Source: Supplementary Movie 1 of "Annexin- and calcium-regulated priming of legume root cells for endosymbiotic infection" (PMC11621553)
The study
The authors image living roots of the legume Medicago truncatula to follow calcium signals and cell reorganisation in cells that interact with symbiotic rhizobia bacteria, and test what a calcium-binding annexin protein does there.

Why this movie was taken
It is the control in a test of the calcium sensor in wild-type (A17) root hairs; the companion movie shows rhizobia-inoculated A17 root hairs. The caption says only "control", presumably not inoculated. Transgenic roots express NR-GECO1, a nuclear calcium sensor (red, brighter when calcium rises). The single panel shows several root hairs, with red fluorescence over what appears to be a grey bright-field image. The methods give confocal time series at 5 s intervals for 10 to 15 min. The file has 120 frames, about 10 min if each is one time point, but this is not stated. No scale is given.

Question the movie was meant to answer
How does the nuclear calcium signal behave over time in control root hairs?

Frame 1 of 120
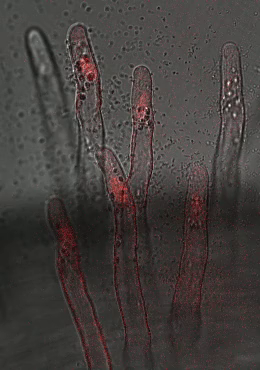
These are living *Medicago* root hairs, single epidermal cells that grow at their tips and are where rhizobia usually enter. In other work, Nod factor perceived at the plasma membrane triggers repeated calcium release into and around the nucleus through nuclear-envelope channels such as DMI1 and CNGC15. A pump, MCA8, takes the calcium back up, and the kinase CCaMK decodes the spikes, which typically recur every minute or two. NR-GECO1 brightens when nuclear calcium rises, so this control tests how quiet the nuclei are without that trigger.

The hairs look healthy and uninfected: straight, with domed tips, no curls and no visible infection threads. Granular cytoplasm fills the region behind the tip, while most of the shank is clear, probably occupied by the central vacuole that presses a thin cytoplasmic layer against the wall. Five hairs show NR-GECO1 signal concentrated below the tip, probably in and around the nucleus, though the nuclear outline is not resolved among the vesicles. Faint signal along the shanks could be peripheral cytoplasm or wall autofluorescence. Two hairs show little or none, perhaps from mosaic transformation or a nucleus out of focus. Small particles surround the hairs; whether they are bacteria is unclear. One frame cannot separate resting fluorescence from a spike.

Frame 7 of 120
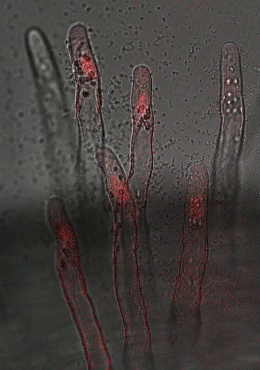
The nuclei stay at a steady NR-GECO1 level while the cytoplasm around them keeps moving. In all five reporting hairs the signal holds its place behind the tip, with no clear rise and decay beyond frame-to-frame flicker. This fits resting calcium, but the interval is only about 30 s if frames are 5 s apart, less than a typical spike period, so it does not yet rule out spiking.

The hairs are alive and actively transporting organelles. Dark bodies shift beside and behind the signal in the two upper reporting hairs, and refractile granules regroup in the weakly labelled hair. In the central upper hair, cytoplasm behind the signal is drawn into two strands that diverge toward the side walls, with the clear vacuole probably wedged between them. Myosin carrying organelles along actin is the likely motor, as in other root hairs, so this remodelling needs no nuclear calcium spike. Tip advance is not detectable over so short a time.

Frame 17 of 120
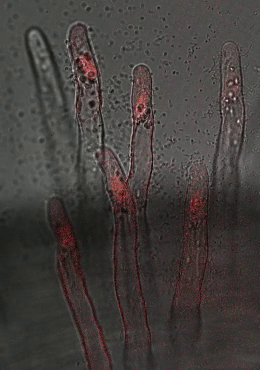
The upper-left reporting hair gives a brief calcium rise. Its NR-GECO1 signal brightens by about a third over two frames, peaks at frame 14 and settles back toward its fading baseline within about three more, roughly 25 s if frames are 5 s apart. The faint signal at its apex nearly doubles one frame before the nuclear peak, so calcium may have risen first in the tip cytoplasm, if some sensor lies there. The other four reporting nuclei show no matching sharp peak, which argues against an illumination change. One small rise is not repeated spiking.

The cytoplasm is far less still. The weakly labelled hair's tight group of refractile granules spreads along the shank. In the central upper hair, one body separates from the cluster behind the signal, moves rootward along the side wall, then pauses there. Such stop-and-go paths suggest organelles engaging and leaving actin tracks, rather than bulk drift.

A ring-shaped body becomes clearer at the rootward end of the signal in both upper hairs. It could be a nucleolus, or an organelle lying over the nucleus.

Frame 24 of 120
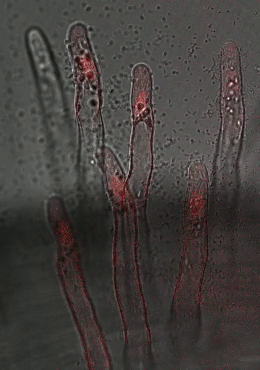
Nuclear calcium shows no new rise and decay: NR-GECO1 only flickers in the five reporting hairs, and the upper-left one's signal slowly fades. At 5 s per frame, about 50 s have passed since that hair's brief rise without a repeat, so fast repeated spiking looks unlikely, though slower or isolated spikes are not excluded.

The boundary between cytoplasm and vacuole keeps remodelling. In the central upper hair, the loose organelle cluster behind the signal draws together, and the cytoplasm's rear edge becomes an arch with two limbs running to the side walls. The vacuole probably fills the clear space beneath it, while actin bundles may support the limbs. In the middle hair, two dark bodies on the tipward side of the signal stay close together.

The ring-shaped body in the central upper hair stays at the signal's rootward end as neighbouring organelles rearrange. That persistence, with its dim centre, modestly favours a nucleolus over a passing organelle, but does not prove it.

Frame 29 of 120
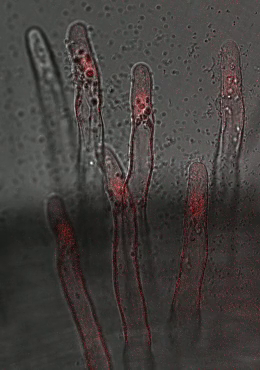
The weakly labelled hair begins to show its nucleus: NR-GECO1 emerges as a diffuse patch around the refractile granules, brightening gradually by about a third. Its granules change from bright spots toward dark-centred rings over the same frames, while the lower-left hair's signal dims, so a slow focal drift bringing some nuclei into the plane and taking others out explains this better than calcium. No hair gives a distinct spike, about 140 s in at 5 s per frame.

Cytoplasmic architecture changes faster. In the central upper hair, the arch at the vacuole boundary breaks down as the organelle cluster loosens and some bodies spread rootward along the side wall. In its upper neighbour, thin strands become distinct in the clear region behind the signal, probably transvacuolar cytoplasm supported by actin, although strands shifting into focus could contribute.

The ring-shaped body in the central hair now has similar round bodies beside it. That weakens my earlier leaning toward a nucleolus; an organelle or small vacuole overlying the nucleus is at least as plausible.

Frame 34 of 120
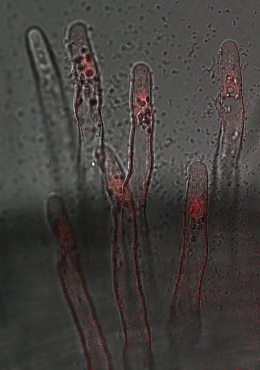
Nuclear calcium shows no clear spike about 165 s in, at 5 s per frame. The lower-left hair's NR-GECO1 signal loses about a third and ends more diffuse, with no preceding peak, while the weakly labelled hair's signal keeps strengthening slightly. Opposite changes in separate cells fit the continuing focal drift better than a calcium response.

The hairs keep redistributing organelles around these quiet nuclei. In the central upper hair, the cluster behind the signal stretches rootward and packs into a short column, while the ring-shaped body stays put. In the lower-right hair, the granules just behind the signal, bright early in the movie, now show as dark-rimmed bodies; the change in contrast probably comes from focus rather than from organelles newly gathering there. In the upper-left reporting hair, the transvacuolar strands rearrange and no longer keep their earlier paths. Nearby cells act differently over the same seconds, so local actin–myosin transport is more likely than whole-root movement.

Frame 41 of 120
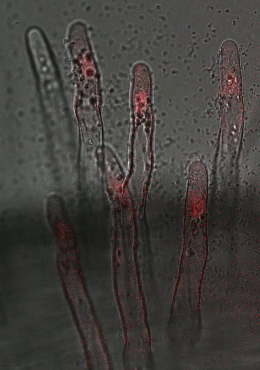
Nuclear calcium shows no new spike by about 200 s, at 5 s per frame. NR-GECO1 strengthens gradually around the granules of the weakly labelled hair without a decay, so its nucleus is probably still coming into focus.

The two upper reporting hairs are growing: since the first frame their tips have advanced about a tenth of a hair width, while their shanks barely move. In the central one the nuclear signal has also moved tipward, by about a fifth of a hair width. In Arabidopsis root hairs the nucleus follows the growing tip at a fairly fixed distance [PMC11178823], and this may be the same behaviour.

The central hair also rebuilds the arch that broke down earlier. Bodies from the packed column spread toward one side wall and line up rootward along it, probably along actin bundles.

Organelles travel in both directions. A refractile body, apparently inside the upper-left reporting hair, moves tipward, whereas a dark body in the lower-right hair drifts rootward. Opposed routes fit streaming on separate actin tracks.

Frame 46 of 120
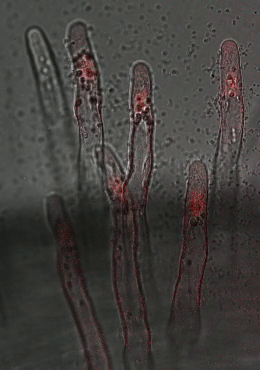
The central upper hair produces the clearest nuclear calcium transient so far. Its NR-GECO1 signal rises over about two frames to roughly one and a half times its starting level at frame 43, then falls just as quickly, back to the start by frame 45 and slightly below it at 46, roughly 20 s in all at 5 s per frame. The signal at its apex doubles over the same frames while the vacuolate shank does not change, so the whole tipward cytoplasm probably took part, if some sensor lies there. In growing root hairs, cytosolic calcium oscillates at the tip [PMC9359386], so this may be a tip pulse that also reaches the nucleus. The other reporting hairs show no matching rise, which argues against a change in illumination. A single event is not Nod-factor-type oscillation; repetition is the test.

In the same hair, organelles behind the signal move tipward and the vacuole boundary reopens into a clear arch. This could be continued streaming rather than a calcium response, since dark bodies in the upper-left reporting hair also gather tipward of their signal.

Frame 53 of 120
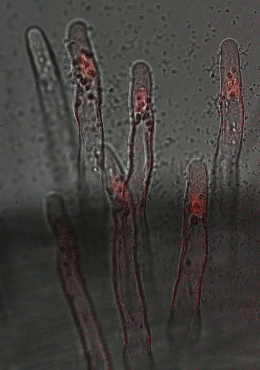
The upper-left reporting hair gives a second nuclear calcium transient: its NR-GECO1 signal rises to nearly one and a half times its level at frame 48, then decays over about two frames. Its earlier rise was about 170 s before, at 5 s per frame, too long ago for regular one- or two-minute spiking. The central upper hair shows a smaller rise of about a quarter at frame 49, gone by the next frame, and the weakly labelled hair's apex brightens by up to about half for around five frames with little nuclear change. These clustered events differ in size, timing and place, so separate calcium fluctuations are likelier than one shared response.

Organelle traffic continues regardless. In the upper-left hair, the refractile body that had been moving tipward rests near a side wall until frame 49, then runs rootward, probably along an actin track, while some dark bodies leave the tipward side of the signal. In the central hair, organelles pack into a cap across the vacuole boundary, and the clear arch beneath it persists.

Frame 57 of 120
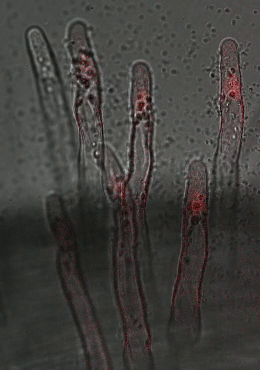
No hair gives a distinct calcium spike. NR-GECO1 fades by the end in the upper-left, central, middle and lower-left hairs together, and the side walls of the shanks fade with it, while the weakly labelled hair grows brighter. Walls cannot report calcium, so the focal plane has drifted away from most of these cells, and the dimming is not a calcium fall.

The upper-left hair remodels its cytoplasm most. Organelles behind the signal pack into a wedge, and strands beneath it sharpen into an X reaching both side walls, probably transvacuolar cytoplasm around actin bundles, with focus helping to reveal them. Deeper in the shank, a large refractile body holds its place. A small bright one emerges beside it and moves tipward, while another streaks rootward at the same time, so these are probably two organelles travelling opposite ways rather than one that turned back. That fits separate actin tracks. The central hair's arch persists.

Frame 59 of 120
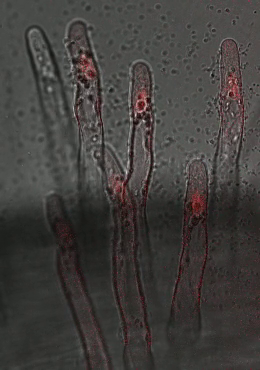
The root hairs show no nuclear calcium spike over this roughly 10 s step. NR-GECO1 recovers abruptly in the final frame in the upper-left, central, middle and lower-left hairs, and shank walls recover with it, while the weakly labelled hair dims. The focal plane has therefore shifted back toward most of these cells; neither the recovery nor the fading before it reports calcium. In the central upper hair, the ring-shaped body gains a sharp, refractile rim in the same step, so I would not count its tighter signal as a transient.

The upper-left hair's X of strands gives way to a clear region bordered by dark bodies. Its crossing is already weakening before the refocus, so transvacuolar strands are probably merging or detaching, but much of the change may be a different depth coming into view. Deeper in the shank, the small refractile body steps tipward, then pauses, while its larger neighbour stays put, which fits intermittent motor-driven transport. The central hair's arch persists.

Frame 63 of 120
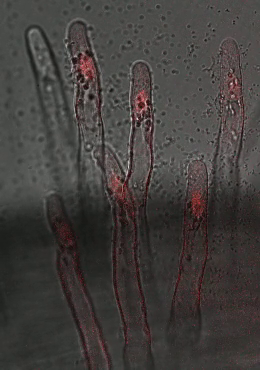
The nuclei give no clear calcium spike over this interval, about 20 s at 5 s per frame. NR-GECO1 dims around the refractile granules of the weakly labelled upper-right hair, but that hair's wall blurs too, while the lower-left hair's wall sharpens as its signal strengthens. A change in focal depth across the root explains this better than opposite calcium responses. The upper-left reporting hair's signal fills in and looks brighter only at the end, so a rise there is unproven. The central upper hair still has not repeated its transient.

Transport continues locally. In the central hair, dark bodies strung along one side wall draw tipward into the cluster behind the signal, so cargo is probably returning along the cortical actin track that earlier carried it rootward. In the upper-left hair, the small refractile body reverses again and creeps rootward, while a dark body just behind the cluster barely moves. That contrast within one cell argues against bulk flow.

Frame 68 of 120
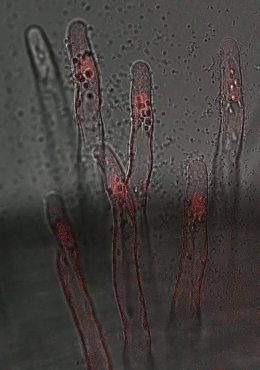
The upper-left reporting hair's late brightening proves temporary. NR-GECO1 stays roughly a fifth to a third above its level before the rise for about four frames, with two small humps, then falls back by frame 68. The middle and lower-left signals keep strengthening instead, as expected from the recent focus change, so a modest calcium rise is possible but weaker evidence than this hair's peak at frame 48. The central upper hair has gone nearly two minutes without repeating its strong transient, at 5 s per frame, so the events remain irregular.

In the upper-left hair, a ring-rimmed body sharpens at the rootward side of the signal, and a similar outline emerges within the middle hair's signal. One such body at each of three nuclei partly revives the nucleolus reading I had weakened, although a focus shift probably helped reveal them and overlying vesicles remain possible.

In the central hair, the organelles behind the signal shift from a cap spanning the cell to a cluster nearer one side wall, and the thick cytoplasmic limb there thins. Actin–myosin transport is probably drawing its contents tipward and inward. The large dark body in the upper-left hair barely moves meanwhile.

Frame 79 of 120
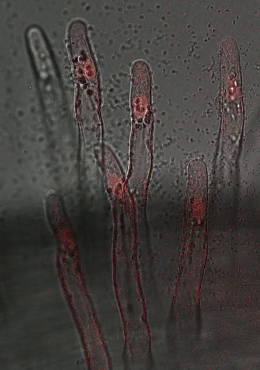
The nuclei give no strong calcium transient over about 55 s at 5 s per frame, but the apices of growing hairs fluctuate. Around frame 73 the apical signal rises by about half or more for a few frames in the central, upper-left and lower-right hairs, while NR-GECO1 in the central nucleus gains only about a tenth and the upper-left nucleus hardly changes. Tip calcium pulses that barely reach the nucleus would fit, but the coincidence in three cells leaves a shared disturbance or imaging change possible.

In the central hair, the trailing organelles retract tipward and pack into a compact row against the rootward side of the signal, while the nuclear signal settles rootward, and the upper-left and lower-right ones do so too. Their tips do not retreat, so the nuclei are probably falling behind growth rather than being carried by whole-cell drift. A thin strand then becomes distinct along one side wall of the central hair.

Several ring-rimmed bodies now lie within the signals of both upper hairs. This weakens my revived nucleolus reading; vesicles or small vacuoles overlying the nuclei fit better.

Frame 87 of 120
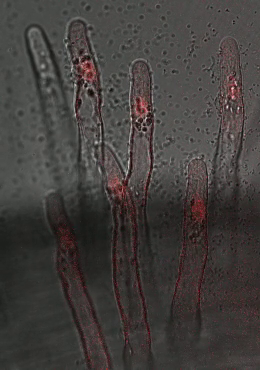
The nuclei remain without a clear calcium spike over about 40 s at 5 s per frame. NR-GECO1 in the lower-right hair becomes more compact and somewhat brighter late on but has not decayed, while the lower-left hair's signal fades slightly; these opposite drifts in separate cells could again reflect nuclei shifting in focus. The central upper hair has gone about three and a half minutes without repeating its transient, arguing further against regular oscillation.

That hair's organelles loosen from their row against the signal and regroup into a rosette bulging rootward into the clear region, so the earlier tipward packing was temporary. The strand beside its wall is lost early. In the lower-right hair, round bodies become grouped just behind the signal, probably by actin–myosin transport, although focus may help reveal them. The upper-left hair reshapes its transvacuolar strands into an arch beneath the large dark body, which holds its place, perhaps anchored where the strands meet.

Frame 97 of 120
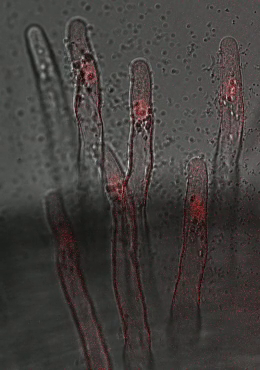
The nuclei show no clear calcium spike over another 50 s or so, at 5 s per frame. They continue to fall behind growth: in the two upper reporting hairs the NR-GECO1 signal shifts a little further rootward while the tips keep advancing, so the gap between tip and nucleus widens. In Arabidopsis root hairs a nucleus can also move backward for a time during growth [PMC11178823]. The central upper hair's signal changes from an irregular patch to a rounded disc around a ring-rimmed body, without a rise and decay, so a nucleus turning or coming into focus is likelier than calcium release. The upper-left reporting hair also shows one dominant ring-rimmed body within its signal. I had favoured overlying vesicles; one persistent body per nucleus now makes a nucleolus at least as plausible.

The central hair's organelle rosette loosens and skews toward one side wall. In the lower-right hair, the group behind the signal spreads rootward. The upper-left hair's arch gives way to a slanting strand reaching one side wall, while the dark body above it stays nearly fixed. Actin–myosin transport probably continues to redistribute cargo around these nuclei.

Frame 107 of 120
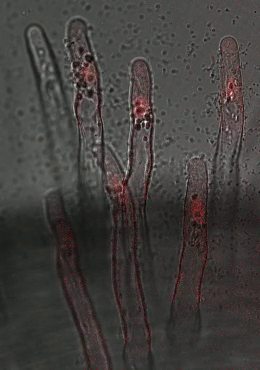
The middle hair shows a small, brief nuclear rise: NR-GECO1 gains about a fifth at frame 102 and is back by about frame 104, and its apical signal rises one frame earlier. Its neighbour, the central upper hair, brightens by only about a tenth at the same time, and the others do not follow, so a weak local calcium fluctuation is possible but unproven. The central hair has gone about five minutes without repeating its strong transient, at 5 s per frame. The weakly labelled hair's signal becomes more compact as a ring-rimmed body sharpens within it, so focus could explain that change.

The central hair's rounded disc of signal breaks into an irregular patch holding several ring-rimmed bodies, which weakens the nucleolus reading for this hair. Its dark organelles pack behind the signal and along one side wall, while one small body trails rootward, nearly stationary.

The upper-left hair remodels its vacuole boundary fastest: strands cross the clear region, shift and waver, then an arch re-forms at the end. A dark body appears above it as others crowd beside the signal. Actin bundles probably rearrange beneath these strands.

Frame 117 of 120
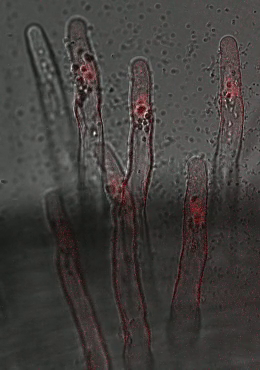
The nuclei show no clear calcium spike in this stretch; NR-GECO1 wavers only at flicker level. The central upper hair has gone about six minutes without repeating its strong transient, at 5 s per frame. A few irregular rises, clearest in the two upper hairs, over nearly ten minutes fit resting nuclei with occasional fluctuations, not Nod-factor-type oscillation.

The upper-left hair reorganises most. Dark organelles behind its signal first shift rootward, then gather along one side wall, dismantling the arch and leaving a thick cytoplasmic limb. Deeper in the shank, a small refractile body moves tipward in short steps with pauses between. These opposed courses again favour separate actin–myosin tracks over bulk flow. In the lower-right hair, the looped cluster behind the signal disperses rootward and the nuclear signal shifts slightly the same way, so its nucleus falls further behind the tip.

The central hair's signal again centres on one dominant ring-rimmed body, while the upper-left hair shows several, so nucleolus or overlying vesicle stays unresolved.

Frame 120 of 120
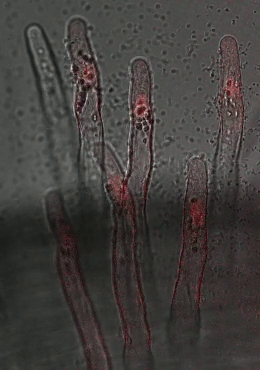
The nuclei end the movie near resting calcium, with no clear NR-GECO1 rise and decay over this last 15 s or so, at 5 s per frame. The middle and lower-left signals both look slightly fuller at the end, while the lower-right one weakens and the image changes as a whole, so a small focus shift explains this better than calcium. The central upper hair's strong transient never repeats. These control hairs therefore show no sustained oscillation, although ten minutes in a few cells cannot measure how often spontaneous transients occur.

Transport continues to the end. In the upper-left hair, the dark organelles along one side wall stretch rootward into a narrow column, and the clear region beside it gains a sharp slanting edge, probably vacuole against a cytoplasmic limb supported by actin. The small refractile body speeds up and runs tipward by more than half a hair width in about 15 s, opposite to the column, so a motor has probably engaged it on a separate track. In the central hair, the trailing organelles and dominant ring-rimmed body barely move, so activity still differs from cell to cell.

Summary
A *Medicago* root hair keeps its nucleus in cytoplasm behind the tip while actin–myosin transport, in other work, moves organelles along the shank. In wild-type hairs without Nod factor, others saw no nuclear calcium oscillation [PMC11839481]. Here NR-GECO1 stayed near baseline most of the time, with a few irregular transients. The central upper hair rose about one and a half-fold at frame 43, within about 20 s at 5 s per frame, with a smaller echo at frame 49. The upper-left hair rose by about a third at frame 14 and by nearly half at frame 48, with a weaker rise around frames 63–66. The middle hair gained about a fifth at frame 102. Slow fading and brightening, including the dip of most hairs at frames 55–58 and the sixth hair's gradual appearance, came from focal drift.

Cytoplasm never rested. Organelles gathered and dispersed, and vacuole boundaries became arches, strands and a brief X (frame 57). The two upper reporting hairs grew steadily, by about a quarter of a hair width relative to their shanks.

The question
Nuclear calcium in these control hairs shows occasional, irregular transients but no sustained oscillation. The companion movie of rhizobia-inoculated hairs shows the contrast: four nuclei spike about twofold roughly every seven to eight frames, 14–19 times in 140 frames. So the sensor construct can report spikes, and the same measurement finds no such train here. Published NR-GECO1 spiking after Nod factor has a period of about 100–120 s [PMC5835324], which ten minutes would also have revealed.

The movie cannot measure spontaneous frequency, because six cells were followed for ten minutes or less with changing focus. Frame timing is assumed for both movies, and inoculation status is inferred from the caption. Small particles around the hairs were not identified.

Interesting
First, the control transients may start in the tip cytoplasm. At frame 43 the central hair's apex doubled while its nucleus rose about one and a half-fold, and at frame 14 the upper-left apex peaked one frame before its nucleus; in the two inoculated hairs compared, the nucleus doubled and the apex rose only about 30–45%. The peak at frame 48 was mainly nuclear, so not all events fit. Tip calcium pulses of growth, spreading to the nucleus, are one explanation. Confidence is high that the strongest transients are real, and low to moderate for a tip origin, since NR-GECO1 was reported undetectable in cytoplasm [PMC5835324]. Paired nuclear and cytosolic sensors, in wild type and in *dmi1* or *cngc15* mutants, would test this.

Second, the nucleus stops following the tip. The central and lower-right nuclei moved tipward until about frames 41–58, then retreated rootward; the upper-left nucleus held its place, then retreated from about frame 71, while tips kept advancing. Tip–nucleus distance widened by roughly a fifth to a quarter in the two upper hairs. In Arabidopsis, nuclei also sometimes move backward [PMC11178823]. Confidence is moderate, because focus changed too. Three-dimensional tracking with a nuclear marker and cytoskeletal inhibitors could decide.

Third, the cytoplasm–vacuole boundary repeatedly breaks down and rebuilds through stretches without nuclear transients, so this remodelling may not need them. Confidence is high for the remodelling, moderate for its independence. Actin and tonoplast markers alongside NR-GECO1, with latrunculin or myosin inhibition, would test the mechanism.

